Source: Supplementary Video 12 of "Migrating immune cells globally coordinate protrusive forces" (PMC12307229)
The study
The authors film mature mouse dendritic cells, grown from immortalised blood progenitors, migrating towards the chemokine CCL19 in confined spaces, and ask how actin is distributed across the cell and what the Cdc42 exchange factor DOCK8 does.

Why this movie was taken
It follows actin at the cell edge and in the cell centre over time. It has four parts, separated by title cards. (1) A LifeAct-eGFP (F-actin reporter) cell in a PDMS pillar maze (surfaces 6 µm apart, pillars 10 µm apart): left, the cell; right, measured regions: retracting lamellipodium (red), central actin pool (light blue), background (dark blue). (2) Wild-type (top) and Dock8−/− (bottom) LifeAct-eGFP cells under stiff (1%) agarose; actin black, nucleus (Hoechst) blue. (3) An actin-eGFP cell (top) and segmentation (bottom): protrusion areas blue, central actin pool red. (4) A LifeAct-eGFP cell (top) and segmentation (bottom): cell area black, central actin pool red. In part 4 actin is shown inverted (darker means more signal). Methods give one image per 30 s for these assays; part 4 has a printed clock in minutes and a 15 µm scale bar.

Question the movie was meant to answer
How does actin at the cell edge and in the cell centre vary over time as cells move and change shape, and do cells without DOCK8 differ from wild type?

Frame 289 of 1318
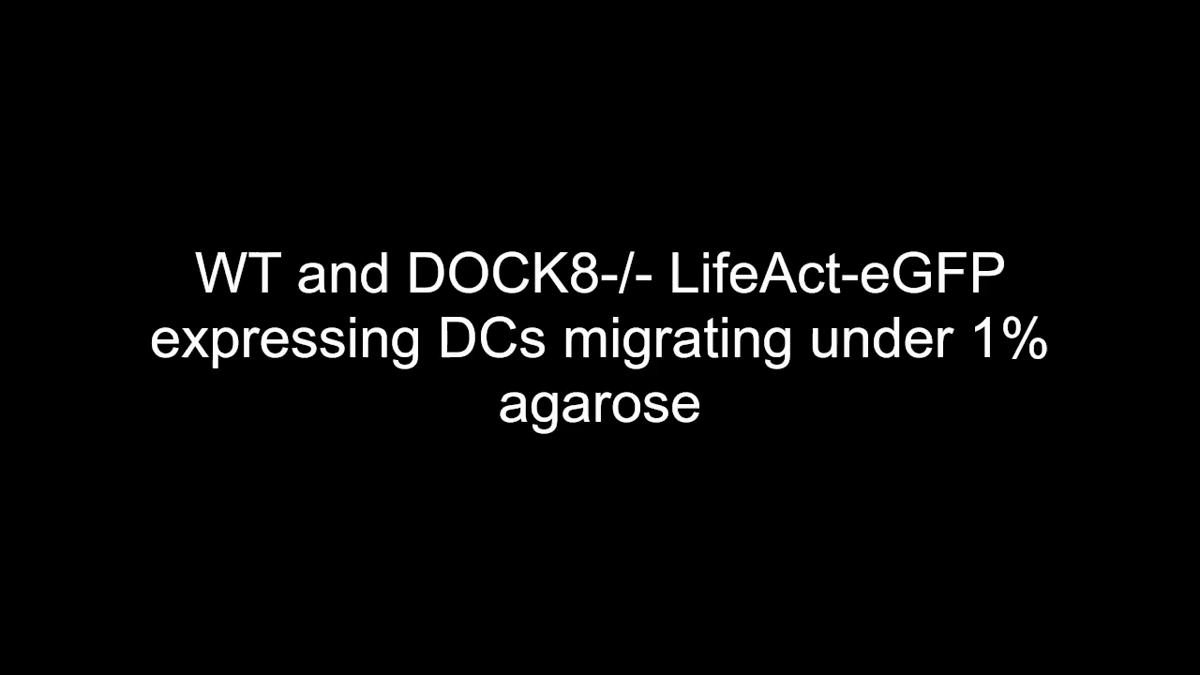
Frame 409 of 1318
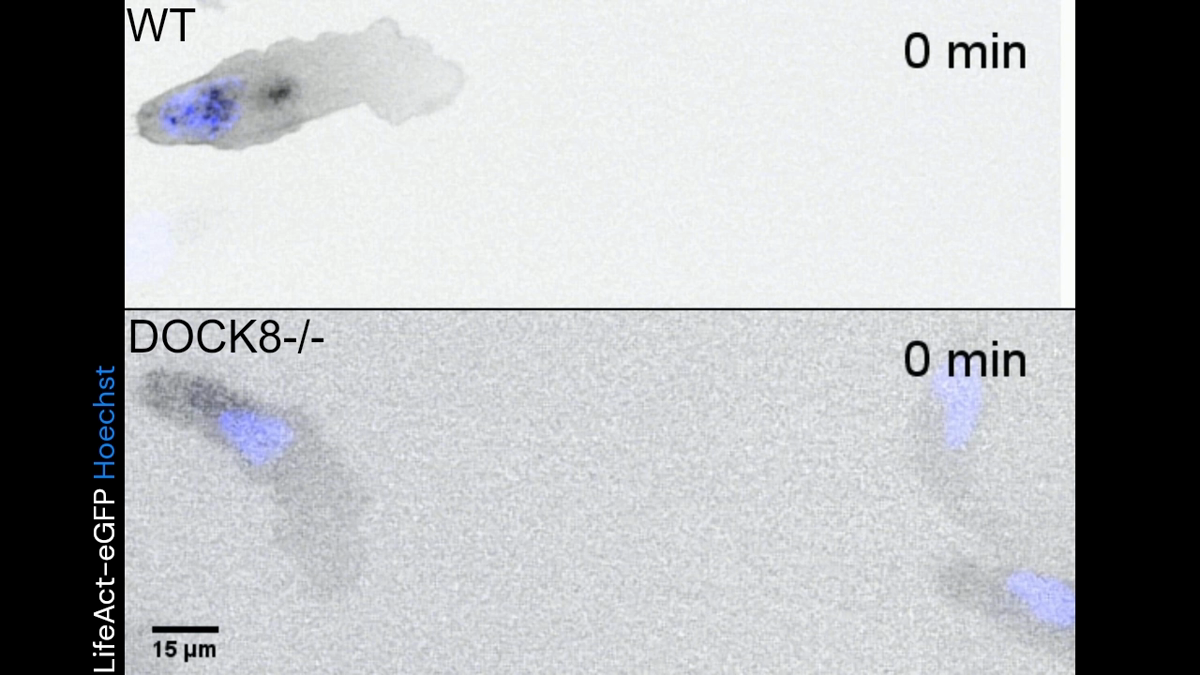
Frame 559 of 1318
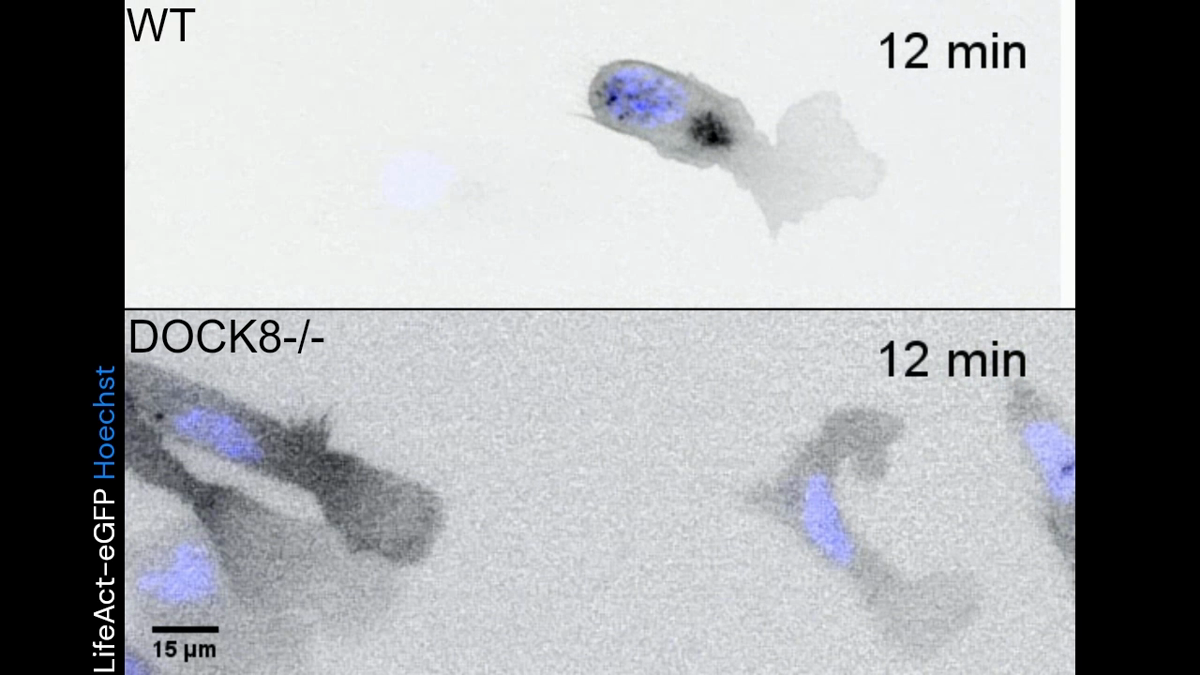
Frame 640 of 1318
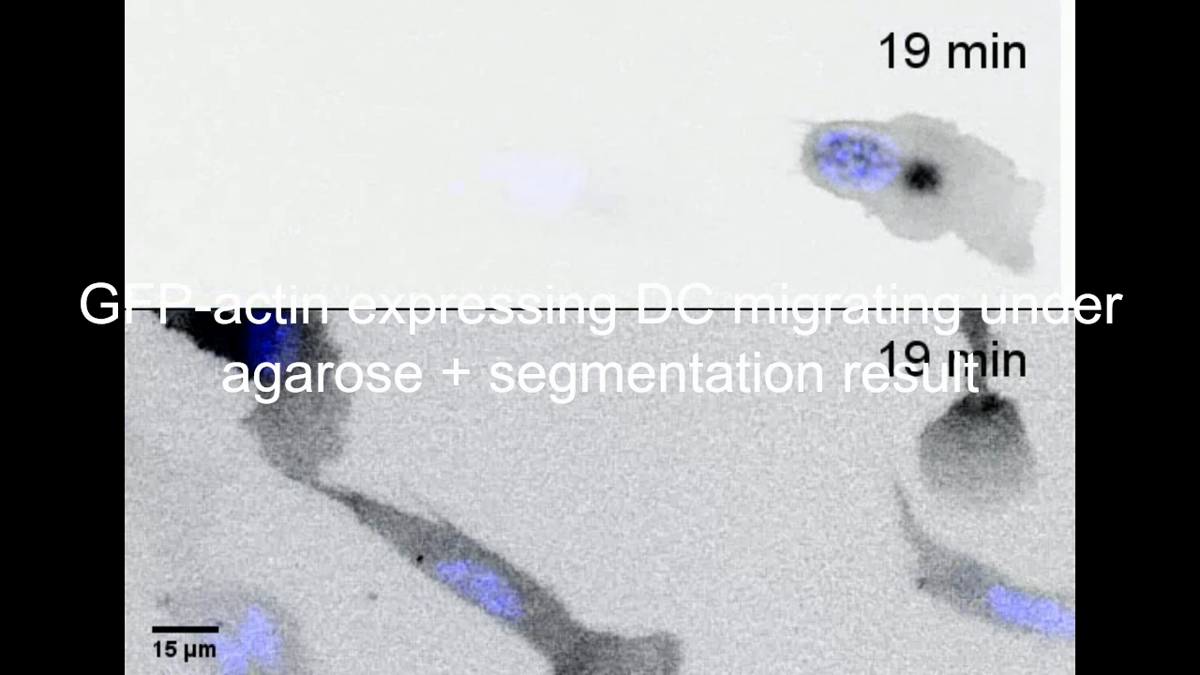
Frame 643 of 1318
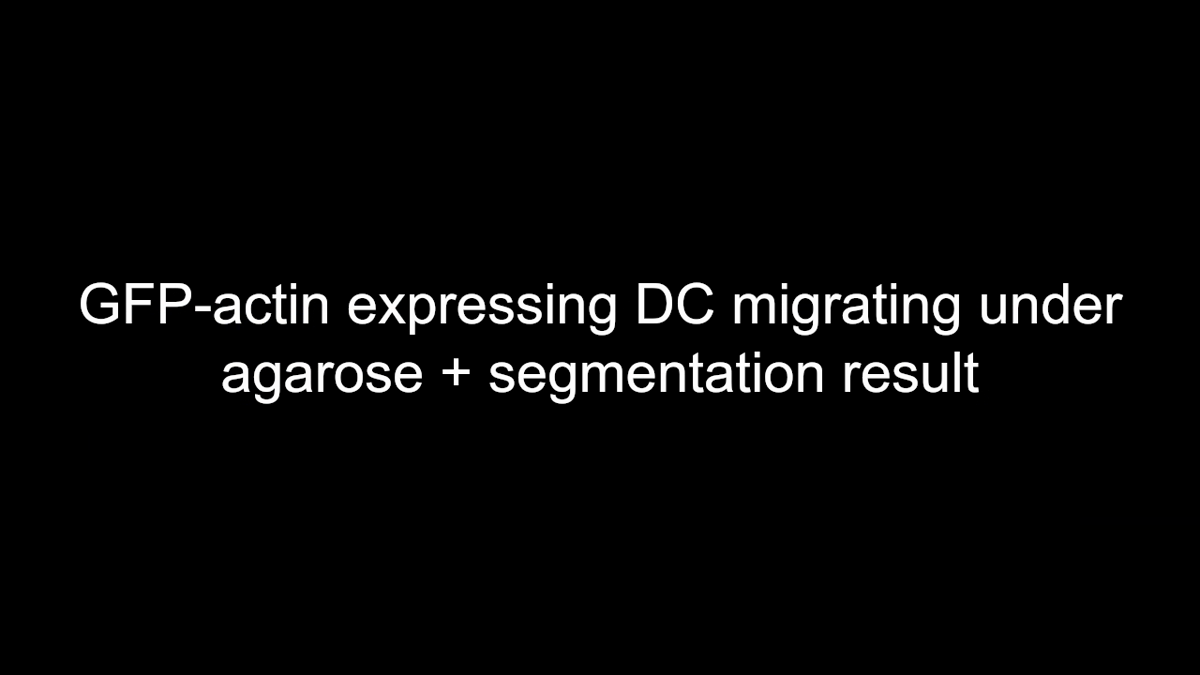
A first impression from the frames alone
Most cells without DOCK8 lack the compact juxtanuclear actin focus, and one spreads F-actin through its front instead. Seen: the wild-type cell carries one compact LifeAct focus just ahead of its nucleus from 0 to 19 min. The first Dock8-/- cell and the well-labelled one (frames 530-640) show no comparable focus. The well-labelled cell has moderate F-actin throughout its lamellipodium, whereas the wild-type lamellipodium is very pale. Known: DOCK8 activates Cdc42, which can act through WASp and Arp2/3. Inference: DOCK8 may set where branched actin is built, with nucleation moving to the edge when it is missing. Limits: few cells, unmatched contrast, noisier mutant panel.

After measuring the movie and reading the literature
Cells without DOCK8 lack the central actin focus
In this movie the wild-type dendritic cell keeps a dense ball of actin just ahead of its nucleus and the two measurable cells without DOCK8 do not, a result that the source paper already reports in hundreds of cells.

A dendritic cell crawling under stiff agarose must lift the gel to make room for its nucleus. Wild-type cells carry a dense knot of F-actin just ahead of the nucleus. Do cells without DOCK8 lack it, and does actin move forward instead? First the limit: nothing in this movie measures cell thickness, so the second question cannot be settled from it.

The first part holds for every mutant cell I could measure, two of two, out of at least six in view. The wild-type focus is present at all 37 sampled time points, about 7.2 times the cell median and 6 µm ahead of the nucleus; the mutants give medians of 2.2 and 1.9, with single values up to 4.2. Dimming the wild-type cell to mutant level and adding real mutant background leaves its focus at 7.3; a flat cell gives 1.3. Noise is not the cause. Against this, two bright mutant cells cut by the panel edge are very dark near the nucleus or lamellipodium base and could not be measured, and the mutant in Video 11 has mottled actin beside its nucleus and a brief patch ahead of it. Otherwise the other movies agree: foci in wild type, no central WASp spots in two mutants.

The second part holds in one of two. The distal front is 0.32 of the cell mean in wild type, 0.53 in A and 0.78 in B, but the focus inflates the wild-type mean. At equal distance from the nucleus A is no richer than wild type, and A is brightest behind its nucleus. B peaks in a broad band 15-19 µm ahead of the nucleus, so it is not evenly spread.

The source paper does the missing work: the pool is in about 90% of 240 wild-type and almost none of 171 mutant cells, DOCK8-GFP restores it, and normalised lamellipodial F-actin is higher in mutants; Fig. 4e shows this live comparison. A review describes the same dependence in T cells.

The best explanation is the paper's: DOCK8, through Cdc42 and partly WASp, builds the central pool, and its loss leaves relatively more actin at the front. That nucleation sites move to the edge is untested; WASp is at the wild-type edge too. The neck band is the one detail I did not find described, and a thick neck or retraction actin would explain it. The main observation is real, and it is the source paper's own result.

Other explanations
1) Contrast or noise hides a mutant focus: under 3% for the 2 measured cells; the paper's phalloidin counts agree. Not tested for the two edge-cut mutant cells.
2) The front difference in this movie is thickness, free LifeAct or reporter level: about 60%. No volume marker; A and B differ threefold in brightness (22 and 73); A matches WT at equal distance. The paper's phalloidin measure is stronger, but it too is normalised to total F-actin density, so losing a bright pool may itself raise the ratio; total F-actin is slightly lower in mutants.
3) Mutants still build a displaced or transient actin patch: about 15%. For: B's neck band, dark bases in two other cells by eye, Video 11 patch. Against: weak (ratio about 2), brief, or at necks and between lobes, where thickness or retraction would also darken.
4) Mutant cells less confined: about 5%. Both are labelled 1% agarose; gel height was not checked; DOCK8-GFP rescue argues against.

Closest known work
PMC12307229 (source, opened): the same cells and finding, with counts, rescue and front measurement. What is left as new: nothing established; only an undescribed neck band in one measured mutant cell.
PMC13314484 (2026 review, opened): nearest other paper; describes the central F-actin pool as markedly absent in DOCK8-deficient T cells, citing Shen et al., Sci Immunol 2025, which I did not open (not found). Different cell type.
PMC7893821 (opened): DOCK8 drives local Cdc42 activation at the leading edge and links functionally with WASp; no central pool in the passages read, and action placed at the edge instead of the centre.
PMC12889812 (preprint, abstract opening only): Cdc42- and WASP-dependent central actin in confined zebrafish neutrophils; DOCK8 not mentioned there.

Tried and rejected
A first automatic segmentation of all objects was discarded because clock, label and scale bar entered the masks. Cell A values from about frame 568 on were set aside because the mask merges with other objects. Numbers for the top-right mutant cell were rejected because the clock overlaps it. That noise creates the difference was tested and rejected. Clipping of the WT focus was not settled: the count of clipped pixels includes panel text. Searches for the T-cell companion and the 2022 WASp paper returned neither.

